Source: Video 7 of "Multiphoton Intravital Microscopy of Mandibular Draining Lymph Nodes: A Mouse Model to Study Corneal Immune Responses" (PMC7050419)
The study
The authors set up multiphoton imaging of the mandibular lymph nodes, which drain the cornea, in living anaesthetised mice. The node is lifted slightly on a spatula and kept at about 37 °C. They film immune cells in untreated mice and after corneal transplantation.

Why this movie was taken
It is the later of two post-transplant time points (14 and 21 days). A CD11c-YFP mouse (C57BL/6) received a cornea from a BALB/c donor, and the node on the operated side was filmed 21 days later in the parafollicular area (T cell zone). Green: the host's own CD11c-YFP+ cells, mainly conventional dendritic cells, with some macrophages and T cells. A blue to cyan signal is also visible; the caption does not explain it (elsewhere in the paper blue is second harmonic signal from collagen). Single 3D-rendered view after a title card, with a printed clock and a colour bar labelled Time. The methods give volumes 70 µm deep, every 30 s for 30 min. Scale bar 50 µm.

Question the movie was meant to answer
What shape are the CD11c-YFP+ cells at this time point, where are they, and how, if at all, do they move?

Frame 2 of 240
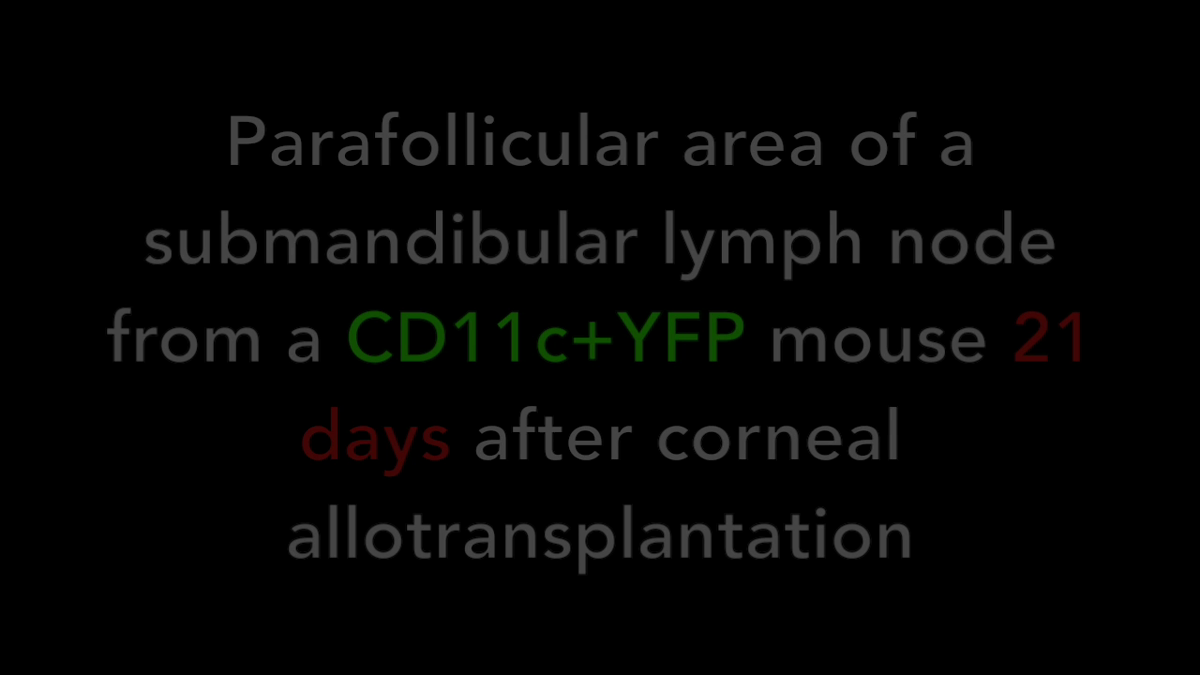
The mandibular lymph node is where a mouse's immune system meets antigen draining from the eye. In its parafollicular T cell zone, conventional dendritic cells sit among a network of fibroblastic reticular cells and display peptides on MHC to T cells, which enter from high endothelial venules and crawl past. Work in other lymph nodes shows resident dendritic cells mostly staying in place while sweeping their processes through passing T cells; newly arrived migratory ones crawl more before they settle.

Here a C57BL/6 host carries a fully foreign BALB/c cornea. Only host cells carry the CD11c-YFP reporter, so a labelled dendritic cell could present graft antigen as processed peptide, by the indirect route, or show intact donor MHC it has picked up, the semi-direct route (PMC6230624). Donor dendritic cells would be invisible. YFP also marks some macrophages and T cells, so shape and movement will have to help tell them apart. By day 21 the host has had ample time to prime T cells, and the node may be sustaining, or winding down, an anti-graft response.

The opening title only identifies the operated mouse, the region and the 21-day time point. No cells are visible yet, so their shape, position and motility remain open.

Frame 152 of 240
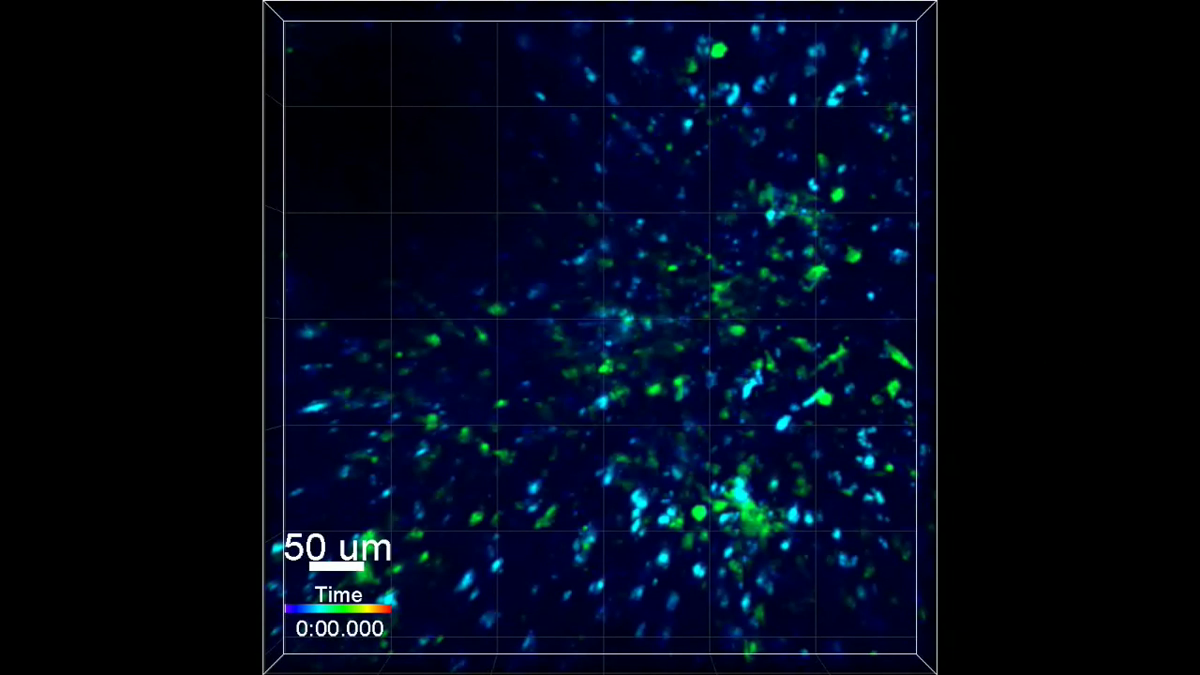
At 21 days the host's CD11c-YFP+ cells still populate the parafollicular zone, so cells able to present graft antigen remain in the draining node. Most are compact, with the brighter bodies roughly 8–12 µm across and many smaller ones about 6–8 µm. A few are stretched to about 25–35 µm, and one spindle-shaped cell carries forked processes, a shape typical of a dendritic cell. Finer processes on the others could be too dim to resolve. The rounder cells could be dendritic cells with retracted processes, macrophages or YFP+ T cells, which shape alone cannot separate.

The cells are unevenly spread: many lie singly, while others gather into looser patches and one dense cluster, perhaps where stroma or vessels hold them. One corner is nearly empty and also lacks the faint diffuse background seen elsewhere. It is therefore more likely tissue outside the imaged depth than a compartment without these cells.

The unexplained second signal comes mainly from separate, cell-sized round or elongated bodies, some touching YFP+ cells. That fits cells better than collagen fibres, but their identity is unknown, and contact in this projection need not mean interaction. The clock reads zero, so motility remains untested.

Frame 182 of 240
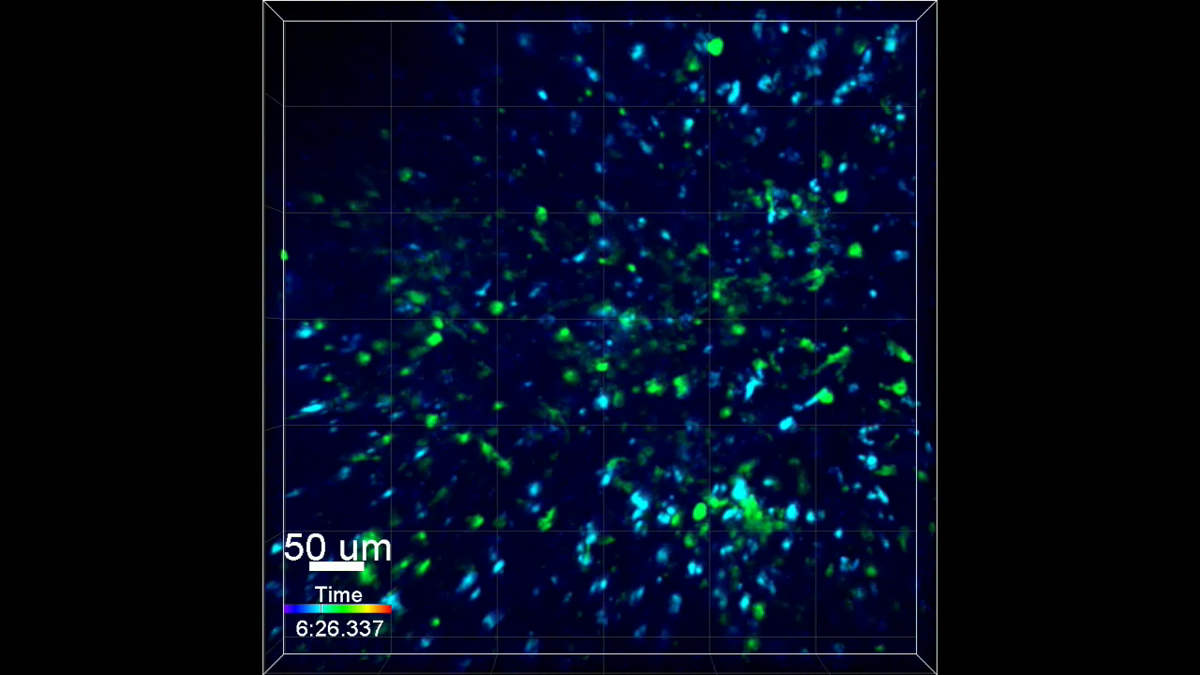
Two behaviours separate over about six and a half minutes. Most CD11c-YFP+ cells hold their places, as expected if they are settled in the T cell zone: about 70% of those that can be followed end within 5 µm of their start after allowing for slight tissue drift. They are not inert, because one stationary cell near a forked neighbour draws out a short process toward the tissue centre.

A smaller set crawls, mostly cells under 8 µm across. About a third of those small cells that can be followed move more than 10 µm, against about one in sixteen of the larger ones. One covers about 37 µm, nearly 6 µm per minute, past second-signal bodies that stay put, so tissue drift cannot explain it. They could be YFP+ T cells or small myeloid cells; T cells in other nodes average more than 10 µm per minute (PMC4865483), so even this one is slow for a T cell.

The formerly sparse region gains many YFP+ cells, which brighten gradually where they are, without tracks leading in. Second-signal bodies and the diffuse background appear there too, spreading outward from the populated side. This favours slow tissue drift or swelling bringing another depth into the imaged volume over a wave of recruitment, though vertical movement by individual cells remains possible.

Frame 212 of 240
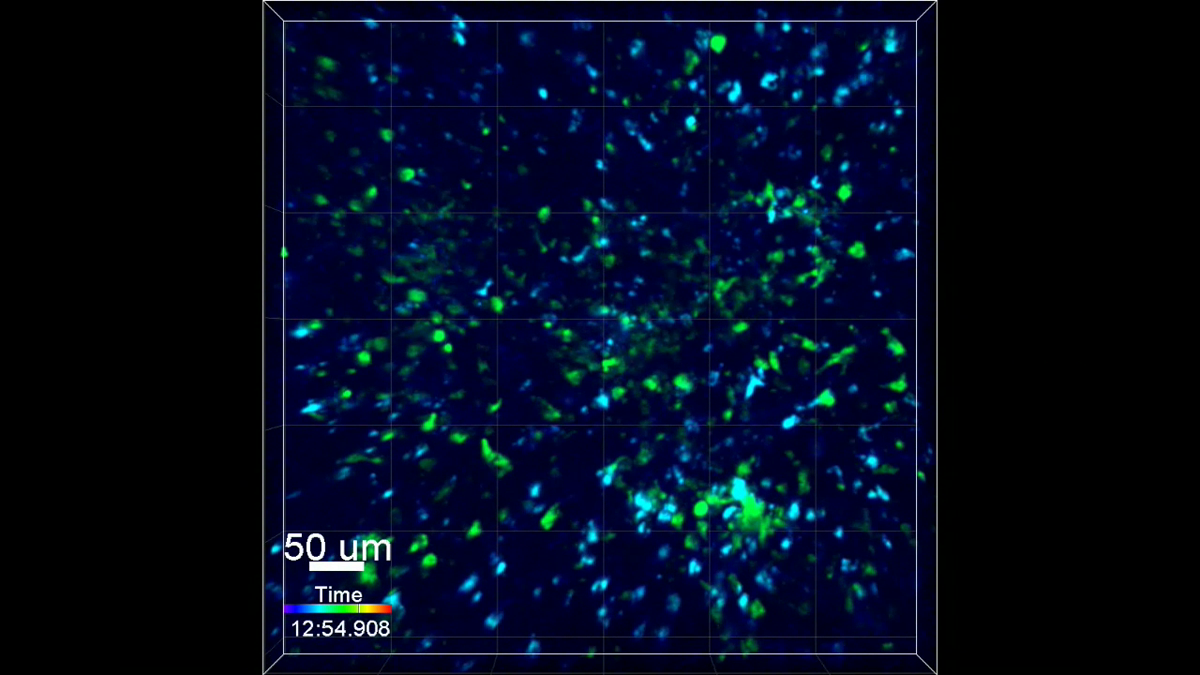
Most of the CD11c-YFP+ population stays sessile through nearly 13 minutes, consistent with dendritic cells or macrophages anchored in the T cell zone. Well-separated bright cells mostly shift about 2–5 µm over this interval, partly through shared tissue drift. Some still remodel. In the lower tissue two neighbouring YFP+ cells now press together, and one sends a narrow process away from its partner, so staying in place does not mean being inactive.

The small crawlers meet larger cells on their way. Beside a larger, nearly stationary cell left of centre, a smaller YFP+ body slips from a neighbour, passes around its edge and separates, covering about 20 µm at 3–4 µm per minute. Nearer the centre, the fast crawler of the first interval reaches another YFP+ cell, overlaps it for about two minutes and is then seen on its far side. These encounters could be brief contacts by YFP+ T cells or small myeloid cells, though overlap in depth could imitate touching.

The once-sparse corner keeps filling as cells brighten almost in place, which still fits a slow depth shift or tilt better than recruitment. Second-signal bodies persist in place; their identity remains unresolved.

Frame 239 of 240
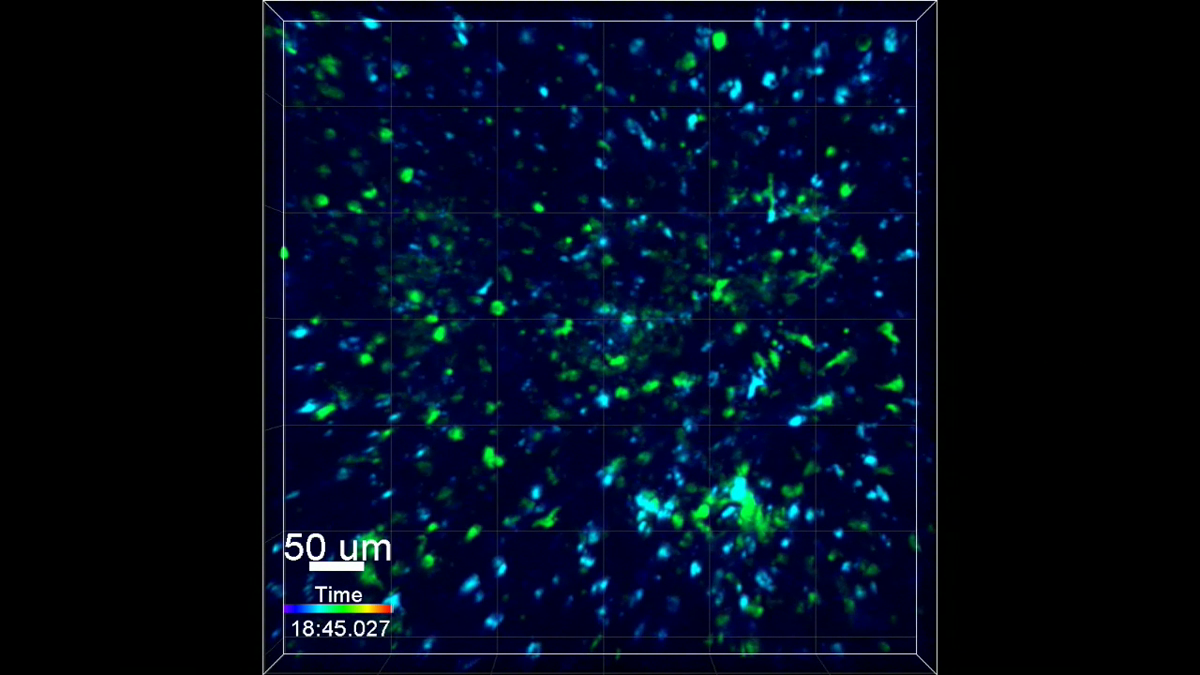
The CD11c-YFP+ population keeps its two behaviours: most cells stay anchored while reshaping, and a minority crawl. Over nearly six minutes about 70% of the cells that can be followed stay within 5 µm. In the lower tissue the narrow process is withdrawn, so it was temporary, and the two neighbours draw in to about 10 µm between centres. Beside the dense cluster, a cell that stayed round for most of the interval becomes irregular near its end. Actin-driven remodelling is likely, though depth shift could contribute.

In the left-hand tissue an oval YFP+ cell elongates and crawls about 20 µm, at 3–4 µm per minute, until it lies against a stationary second-signal body. Another passes a YFP+ neighbour and covers about 25 µm. The small body that left the larger cell moves on by another 20 µm. At the far side of the volume, a spindle-shaped cell shifts its bulk into a leading bulge and leaves a narrow rear, as crawling cells do. The formerly sparse corner continues to gain cells, again without clear incoming tracks.

The dense cluster keeps YFP+ and second-signal bodies side by side, suggesting a shared niche but not proving contact or antigen presentation. At day 21, then, the evidence favours scattered, compact-to-elongated, mostly sessile cells with small slow crawlers among them; whether they are still priming T cells remains untested.

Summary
In the draining node, dendritic cells hold processed antigen on MHC and let T cells crawl past to sample it. Here the labelled cells belong to the host, so any graft antigen they present would be host-processed peptide or donor MHC they had picked up. At 0:00 the CD11c-YFP+ cells are scattered singly, in loose patches and in one dense cluster, beside unidentified second-signal bodies. By 6:26 most have kept their places, but small cells crawl among them, one by about 37 µm. A nearly empty corner gains cells and diffuse background together, suggesting slow depth drift more than recruitment. By 12:55 two neighbouring lower cells press together, one with a narrow process, and small crawlers have passed larger YFP+ cells. By 18:45 that process is gone, a cell beside the cluster has become irregular, and an elongated cell has crawled up to a second-signal body. The population therefore looks mostly anchored but locally active, as expected of settled dendritic cells or macrophages, with a slow-moving minority. T cell priming was not visible.

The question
The movie answers this partly. The CD11c-YFP+ cells are mostly compact, the brighter ones about 8–12 µm across with many smaller ones; some reach 25–35 µm and at least one shows forked processes (frame 152). Finer dendrites are not resolved, and perspective through the volume may stretch some outlines. They are scattered through the imaged T cell zone, with patches and one dense cluster (frames 152–239). In each interval about 70% of cells that could be followed stayed within 5 µm, while 10–15% moved more than 10 µm, mainly the smallest; fast or fading cells are easily lost, so this may undercount movers. Crawlers that could be followed moved at roughly 2–6 µm per minute. The untreated node shows the same broad division into static larger and motile smaller cells, so it is not peculiar to grafting. Depth drift limits judgement of vertical movement and new arrivals. Without a second cell marker and matched replicates, neither cell type nor any effect of the graft can be assigned.

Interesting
First, the second signal comes largely from discrete, cell-sized bodies that stay put for 18:45. They shine in both displayed channels and are also abundant in the untreated node, so the graft need not have caused them. They could be autofluorescent macrophages or other cells. I am fairly confident they are not typical collagen fibres, but unsure what they are. Spectral imaging, changing the excitation wavelength and macrophage staining would test this.

Second, one dense cluster keeps YFP+ cells and these bodies together throughout. It might be a perivascular or macrophage-rich niche. Its persistence is clear; its meaning is a guess. Labelling vessels, fibroblastic reticular cells and macrophages, then measuring three-dimensional distances against randomised positions, would test it.

Third, small YFP+ cells crawl past larger, anchored ones and sometimes overlap them for a few minutes before moving on. They may be YFP+ T cells or myeloid cells sampling settled dendritic cells, though they are slower than T cells usually are. I am confident that they move, less so that they touch, because depth overlap can imitate contact. A T cell marker in the same mouse, with three-dimensional tracking of contact times on grafted and ungrafted sides, would test it.

